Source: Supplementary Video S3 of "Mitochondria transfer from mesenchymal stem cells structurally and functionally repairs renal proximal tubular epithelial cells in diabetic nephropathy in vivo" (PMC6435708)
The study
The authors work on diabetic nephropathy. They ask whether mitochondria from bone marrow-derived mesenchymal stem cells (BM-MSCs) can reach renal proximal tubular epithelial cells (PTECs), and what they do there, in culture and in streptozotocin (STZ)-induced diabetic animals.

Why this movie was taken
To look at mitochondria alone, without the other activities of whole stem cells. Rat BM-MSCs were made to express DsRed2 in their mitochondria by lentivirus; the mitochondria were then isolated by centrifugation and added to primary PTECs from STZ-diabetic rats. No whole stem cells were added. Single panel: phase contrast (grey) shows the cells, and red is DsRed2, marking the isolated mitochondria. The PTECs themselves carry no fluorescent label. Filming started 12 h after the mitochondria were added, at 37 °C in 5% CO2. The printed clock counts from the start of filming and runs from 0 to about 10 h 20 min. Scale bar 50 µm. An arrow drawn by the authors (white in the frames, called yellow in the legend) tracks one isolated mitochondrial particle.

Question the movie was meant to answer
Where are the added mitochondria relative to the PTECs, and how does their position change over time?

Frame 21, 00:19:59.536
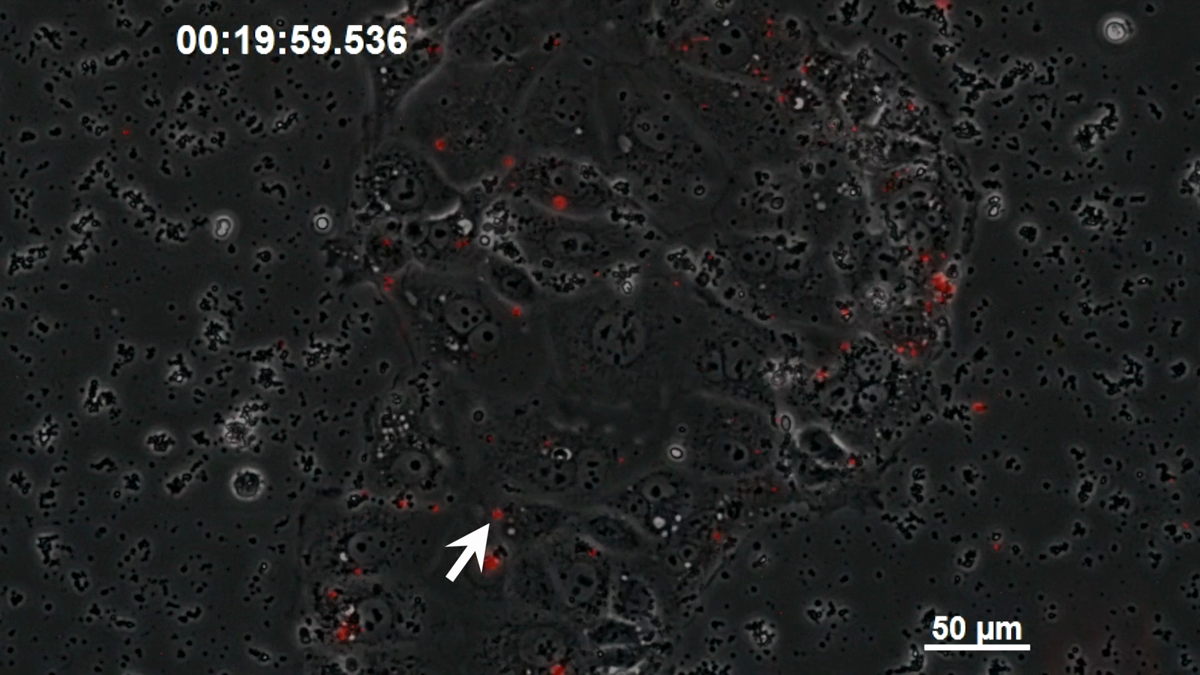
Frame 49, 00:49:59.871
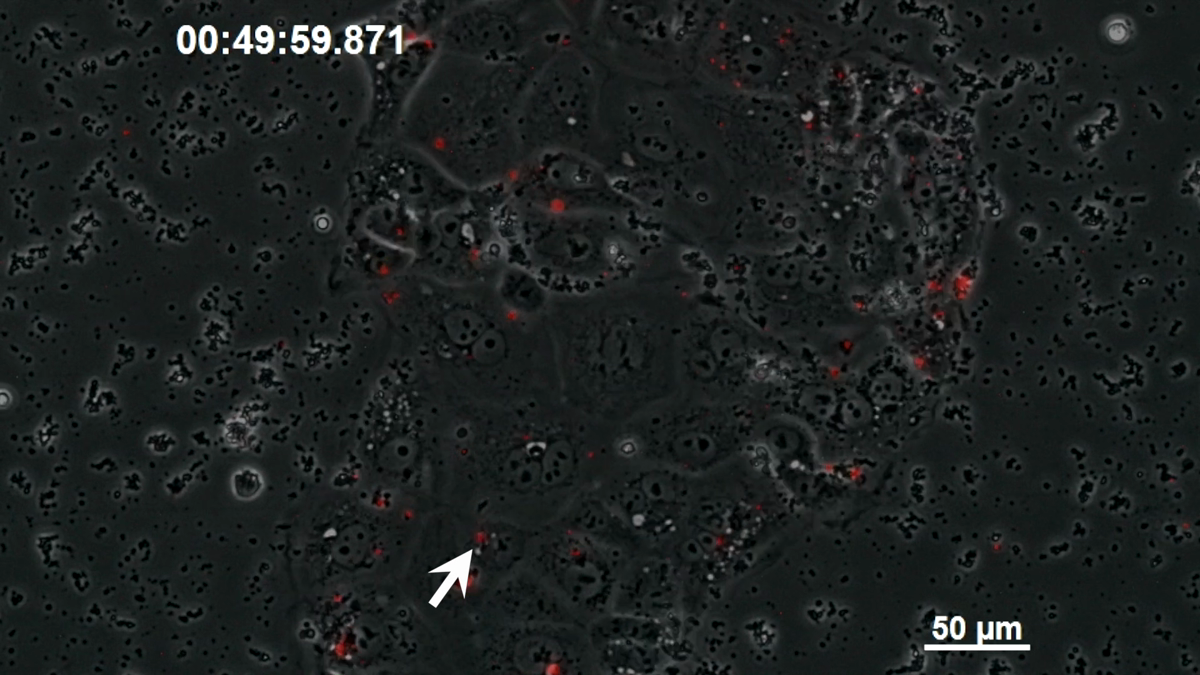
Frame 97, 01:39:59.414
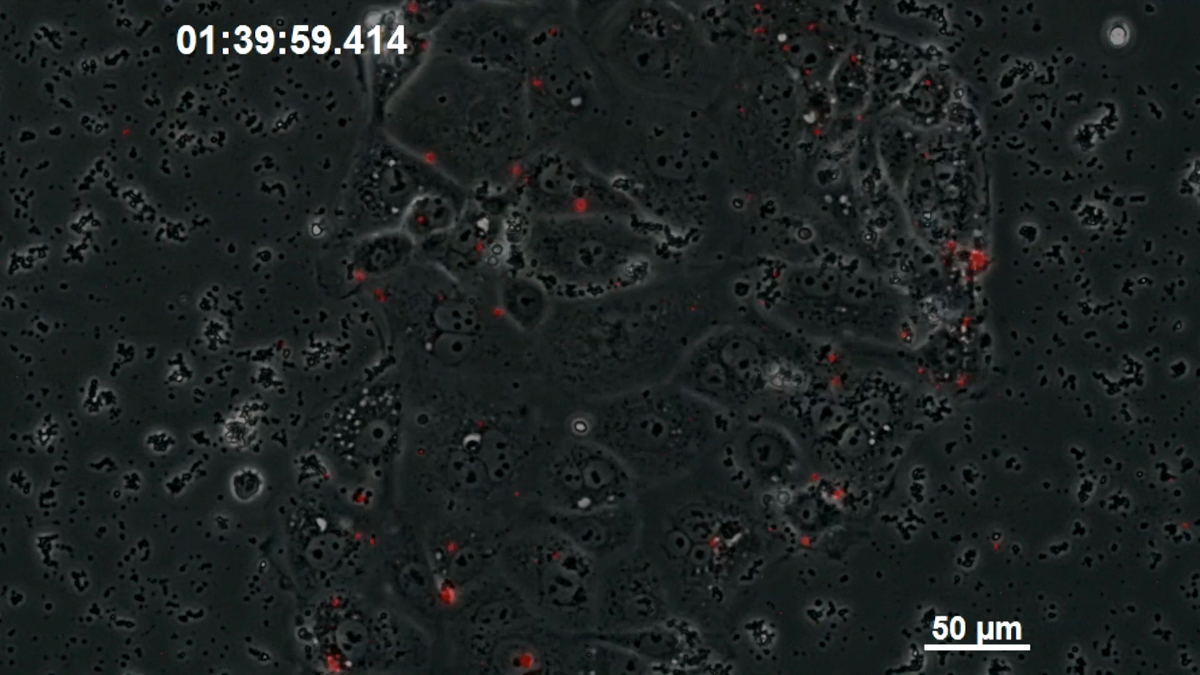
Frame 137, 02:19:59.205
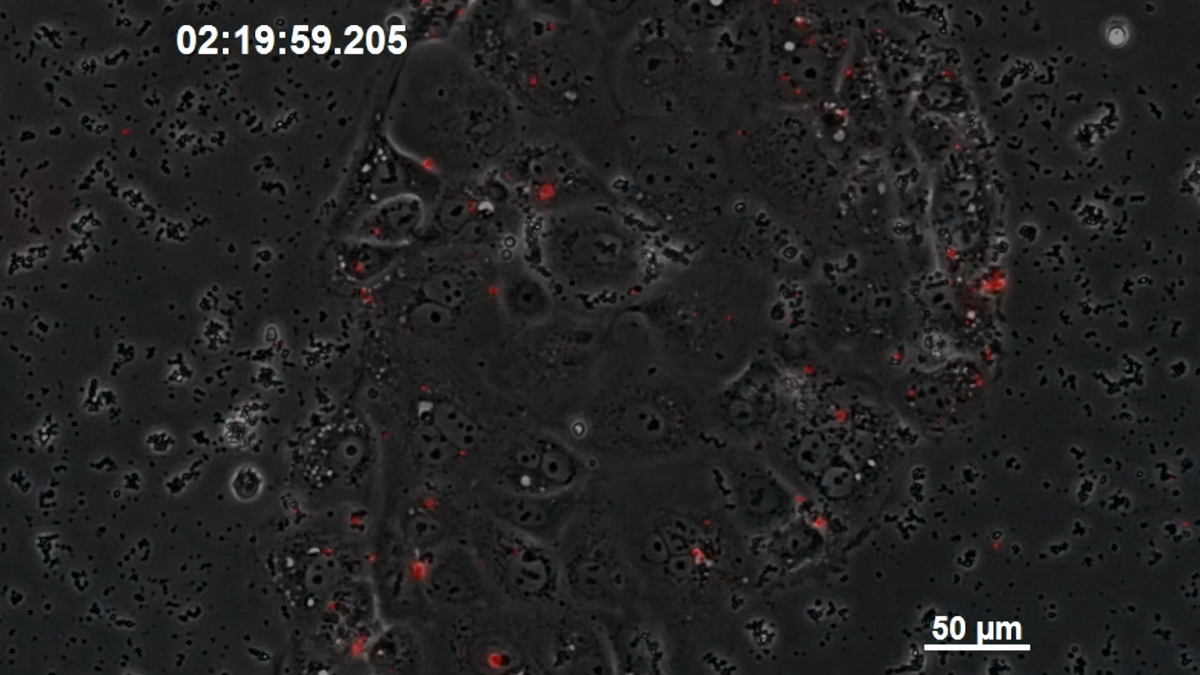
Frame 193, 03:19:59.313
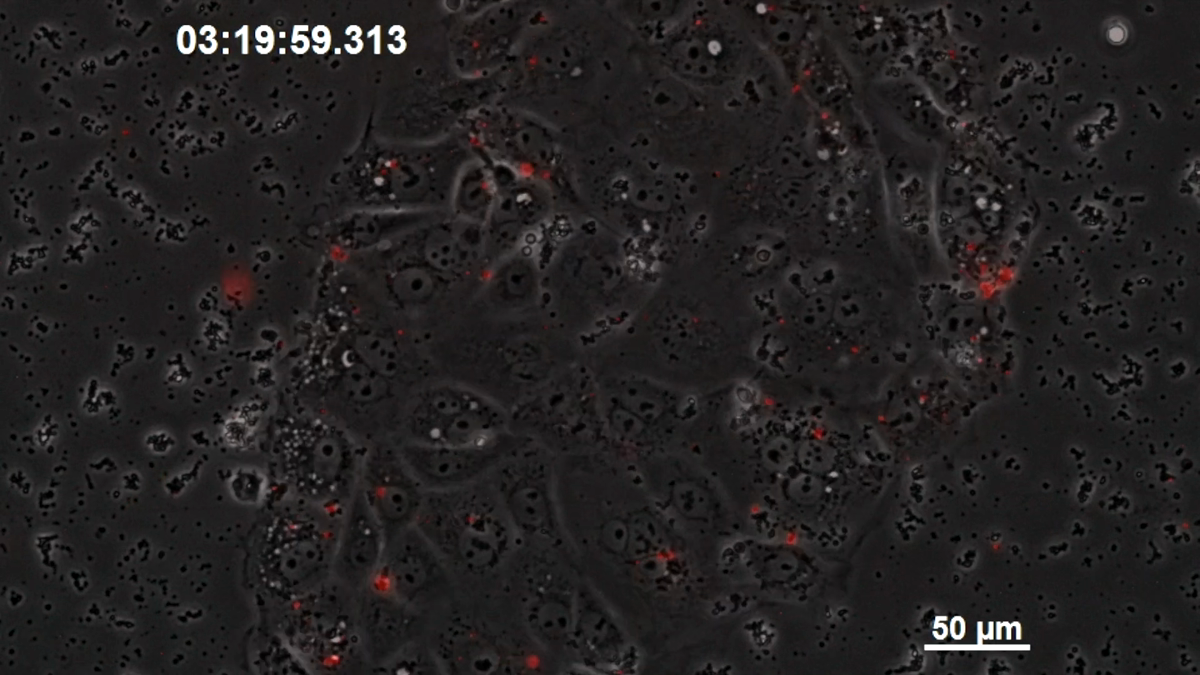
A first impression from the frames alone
One epithelial cell parts its chromosomes into four masses but cleaves into only two daughters, one keeping a DsRed2 spot. Seen at the five-minute steps: the nuclear outline is lost at about 1:20-1:30, a branched chromosome plate shows at 1:45, four chromatin masses at 1:55, and two flattened daughters at 2:20. Two other divisions in the same island are bipolar (about 3:20 and 9:35). Established elsewhere: multipolar spindles arise in polyploid cells or cells with extra centrosomes, and tubular cells can become polyploid after injury. Inference: two chromatin masses may enter each daughter, which would produce binucleate or aneuploid cells. That could explain the paired nuclei in this island and would divide attached donor mitochondria unequally. Any link to diabetes or to the added mitochondria is untested.

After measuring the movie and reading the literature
One kidney cell splits chromosomes four ways
In one of four cell divisions seen, a rat kidney tubule cell with a single very large nucleus pulled its chromosomes into four groups but split into only two cells, and each appeared to keep two touching nuclei until the film ended.

What cannot be tested comes first: poles, centrosomes and DNA are unlabelled, there is no untreated or non-diabetic movie, and the event is one cell, 1 of 3 divisions seen in this film and 1 of 4 overall.

Most cells divide by pulling their chromosomes to two poles and cutting between them. This tubular cell did something else. It begins with a single round nucleus about 1.5 times as wide as its neighbours', with some eight nucleoli. The outline is intact at 1:25 and gone at 1:30. At 1:45 the chromosomes form a branched plate, and at 1:55 four separate dark masses. A background-corrected detector finds one mass at 1:45, four at 1:55 and 2:00, and none at 1:30 and 1:35. It also finds none in the blurred 1:50 image and only three and two at 2:05 and 2:10, as the masses fade; a stricter version found none at all. The count of four therefore rests on two images and on the eye. Only one effective cleavage follows, with two daughters by 2:25.

The first reader guessed that each daughter received two masses. Following them supports this. The left daughter has two touching nuclei by 3:30 and keeps them to 10:20. The right daughter looked single at first, but shows two overlapping nuclei from about 4:10-5:10 to the end. Neither divides again, and they do not fuse back together within eight hours. The two other divisions here are bipolar, as is one in S1.

One detail needs correcting. Three DsRed2 particles lay over the mother; two went right and one faint one left. Both daughters keep signal, and three particles say nothing about regulation.

The best explanation, by inference, is a polyploid cell with extra spindle poles. The main rivals, a twisted bipolar plate or later lobing of daughter nuclei, fit four early masses and paired nuclei less well, but lobing is not fully excluded for the right daughter. Diabetes, donor mitochondria and illumination are untested as causes. Coarse searches of three other movies found no repeat, a weak negative.

The source paper's searched text, Fig. 2 and video legends describe particle tracking and no such division; Figs 1 and 3-6 and supplementary figures were not viewed. The kind of event is known: PMC5355243 names incomplete multipolar mitosis as a minor origin of binucleate human cells, and multipolar mitosis of tetraploid cells is established. Tubular polyploidy with sporadic binucleate cells is also published. What is left as new is one filmed example in primary tubule cells with both daughters binucleate. The next step is DNA and centrosome labelling, with counts of four-way divisions in diabetic and healthy cells, with and without added mitochondria.

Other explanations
(a) Bipolar spindle with bent or twisted plate: about 0.06. A bent plate could look branched, and only two images give four counted masses; but four separate masses and two nuclei per daughter argue against it.
(b) Two overlapping mitotic cells: about 0.03. Only one nucleus and outline precede mitosis (frames 1-85), and two daughters follow.
(c) Bipolar division, then lobing or fragmentation of the daughter nuclei: about 0.05. Least excluded for the right daughter, whose upper nucleus is partly hidden; but the masses precede the furrow.
(d) Focus, compression or debris: about 0.01. None detected at 90 and 95, and the masses move into the daughters.
(e) Delayed cleavage into four, or furrow regression: not seen in 8 h.
(f) Donor mitochondria, diabetes or phototoxicity as cause: cannot be tested; two other divisions in the same field were bipolar.

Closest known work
Nearest: PMC5355243 (opened in passages). Live imaging of asbestos-treated human bronchial and mesothelial cells names 'incomplete multipolar mitoses' as one of three origins of binucleated cells; cytokinesis failure of mononucleated cells gave 97% and 90.5%. Same: multipolar division yielding binucleate daughters. Differs: human lines, asbestos, not kidney; passages read do not say whether both daughters are binucleate. What is left as new is the setting (primary rat tubule cells) and one filmed cell in which both daughters end binucleate.
PMC3208627 (opened): tetraploid cells with extra centrosomes form bipolar, tripolar or tetrapolar spindles; more multipolarity without p53. Cytochalasin-made binucleates, not kidney.
PMC2289843 (opened): tripolar and tetrapolar mitoses in tumour lines and HEK293; one tetrapolar metaphase gave three nuclei. Transformed cells.
PMC6721694 (opened): multipolar divisions of heated cancer cells.
PMC9532438 (opened): tubular cells become polyploid after acute injury, mostly mononuclear, sporadically binucleated; no multipolar division in passages read.
PMC10635654 (opened): polyploid tubular cells after injury; no relevant hit.
PMC7998912 (abstract only): blocking respiration gives multipolar spindles in HeLa; no mitochondrial transfer.

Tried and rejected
The 5 SD detector without background removal found nothing even where four masses are plain to the eye, so its null cannot count; it was replaced by a background-corrected 2.5 SD one with frames 90 and 95 as negative controls, which still misses masses at 109, 123 and 128. A possible further mitosis at frames 263-335, lower right, keeps its nuclear rim, so it is interphase. The right daughter first looked like one fused nucleus; later frames show two overlapping. Equality of the four sets was not judged: phase-contrast area is not DNA content. A search on mitochondrial transplantation with multipolarity or binucleation found no direct precedent.

